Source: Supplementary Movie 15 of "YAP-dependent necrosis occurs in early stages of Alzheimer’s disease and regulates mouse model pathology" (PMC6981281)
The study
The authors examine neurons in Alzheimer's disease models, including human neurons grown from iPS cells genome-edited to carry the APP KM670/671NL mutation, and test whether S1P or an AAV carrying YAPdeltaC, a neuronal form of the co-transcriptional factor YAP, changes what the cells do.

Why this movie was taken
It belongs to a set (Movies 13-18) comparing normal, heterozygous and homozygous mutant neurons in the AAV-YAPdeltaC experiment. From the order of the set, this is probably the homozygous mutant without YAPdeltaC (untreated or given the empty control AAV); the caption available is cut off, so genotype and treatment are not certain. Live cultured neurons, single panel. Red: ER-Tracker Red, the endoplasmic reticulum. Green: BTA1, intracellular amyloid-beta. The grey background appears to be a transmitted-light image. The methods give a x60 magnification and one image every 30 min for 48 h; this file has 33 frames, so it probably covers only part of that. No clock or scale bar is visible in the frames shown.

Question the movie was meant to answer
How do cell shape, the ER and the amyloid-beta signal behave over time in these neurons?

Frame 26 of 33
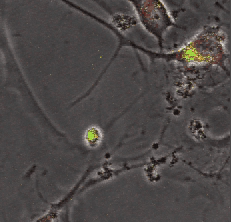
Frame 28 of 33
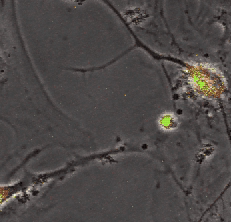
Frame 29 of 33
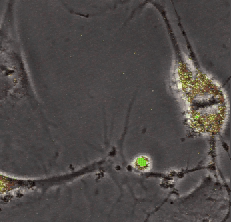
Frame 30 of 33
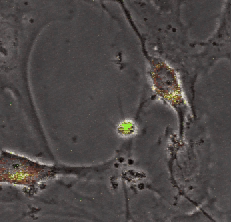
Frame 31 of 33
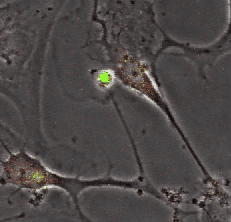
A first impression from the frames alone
An amyloid-loaded cell with long processes shows a metaphase-like bar. Seen: the soma rounds and its BTA1 pool breaks up (28). A dense transverse bar flanked by label-free zones then lies between two BTA1/ER-Tracker lobes, with no clear nucleus (29). A smaller soma with an oval nucleus and nucleolus-like spot follows (30). Known: some progenitors and glia keep processes through mitosis, and cell-cycle re-entry is reported for stressed neurons. Inference: a dividing progenitor or glial cell, or a neuron re-entering the cycle. The background does not mention division. Against it: labelled area nearly doubles in frame 29, two processes converge on one end, no chromosome separation was caught and no sister is identifiable, so two overlapping cells with a cleft between them remain possible.

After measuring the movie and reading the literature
Amyloid-loaded, process-bearing cell appears to be dividing
In one frame of one movie, one amyloid-loaded human cell that keeps its long processes, in a culture treated as non-dividing neurons, shows what looks like chromosomes lined up for division, although no DNA stain was used and the separation of the chromosomes was not caught.

Limits first: this is one cell in one of 33 frames, with no DNA label, no anaphase and no sister, and it did not repeat in five other movies. Cell type and cause cannot be tested here.

The paper follows amyloid-loaded iPSC-derived cells as neurons. This file is the homozygous mutant after AAV-YAPdeltaC, not an untreated control.

What is seen: in frame 29 a straight dark bar, about 25-27 by 5 pixels, crosses the soma between two bright zones. Bar and zones exclude ER-Tracker and BTA1, which lie at both ends. A nucleus-like hole in the label is present in frames 25 and 27, absent in 28, replaced by one large central zone with the bar in 29, and present again in 30 and 33. That sequence fits loss of the nuclear envelope, metaphase and a reformed nucleus. I infer metaphase at about 83%.

What speaks against it: label in frame 29 is about 1.6 times that in frame 28 while a floating bead is steady, the footprint doubles, and two processes meet at the top. The nucleus is back by the next frame, which is fast for an interval near 30 min. A second, overlapping cell would explain these points. The hole test found no second nucleus, but it also found none in frame 28, so a hidden nucleus is possible. Registration failed, so identity of the cell across frames 28-30 rests on appearance.

The ordinary account is a cycling progenitor or immature glial or neural cell. The cells came from dissociated neurospheres, with no AraC or selection listed for them. Such spheres hold proliferating progenitors and give mixed cultures (PMC4699090). Long processes do not exclude division: elongated cells can keep them through mitosis (PMC7619237), as do human outer radial glia in culture (PMC7467727). A mature neuron re-entering the cycle remains possible at about 10%.

For the paper, Fig. 10g appears to show frames 1, 11, 23 and 33 of this movie as one neuron over 0-720 min (by eye). It skips frame 29, so the final cell could be a daughter or a neighbour. This concerns one example row, not the paper's counts. Figs. 6, 8 and 10 and Supplementary Fig. 15 show no division marker, and keyword searches of text, supplement and reviews found no mention of mitosis in these cultures. 

Phospho-histone H3 or a DNA dye, with MAP2, SOX2 and GFAP on the tracked cell, would decide it.

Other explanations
(a) Metaphase in another cell overlapping the loaded cell: about 0.25, within the 0.83. For: label sum, two upper processes, fast return of a nucleus. Against: no second nuclear hole in 29, no visible boundary.
(b) Fold, cleft or border between two stacked interphase cells: about 0.1. For: area, label rise, two processes. Against: two cells predict two nuclear holes, none besides the bar zone is found; label continues round the right end of the bar.
(c) Differentiated neuron re-entering the cycle through amyloid stress or YAPdeltaC: about 0.1, within the 0.83. No evidence for neuronal identity or for either cause.
(d) Dying cell with condensed chromatin: about 0.04; the next cell looks healthy in frames 30-33, if it is the same.
(e) Splice or compression artefact: about 0.02; bead signal is continuous.

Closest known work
Nearest opened: PMC4699090: neurospheres from human iPSCs contain proliferating PAX6/Nestin progenitors and give mixed neurons and astrocytes. Same culture type; no amyloid, no live mitosis. Left as new: one probable live metaphase in an amyloid-loaded, process-bearing cell, at the place of the cell that the paper's Fig. 10g presents as a rescued neuron.
PMC7619237: elongated cells keep shape and protrusions in mitosis; different cells, same principle.
PMC7467727 (passages): human outer radial glia keep a long fibre in dissociated culture and divide; no amyloid.
PMC3510051 (passages): fly roughex photoreceptor neurons go through metaphase without cytokinesis; mutation, other organism.
PMC6981281 (source): same movie, no division reported in what was read.
Abstract only: PMC2783633, PMC9209725, PMC3227450, PMC7280246 (cell-cycle re-entry in AD or amyloid-treated neurons).

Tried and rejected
Frame registration: failed. Template scan as a cross-movie detector: not specific. Label conservation as proof of division: signal rises 1.6-fold, so it speaks against a simple one-cell account, though focus and rounding may add (tracked soma ranged about 26k-39k green in frames 20-28). Hole test for a second nucleus: none found in 29, but it also misses in 28. A 90 min interval (33 frames over 48 h) would ease the fast nuclear return but conflicts with Fig. 10g labels. Bar size in micrometres was not reported, since the scale bar is only in the figure.

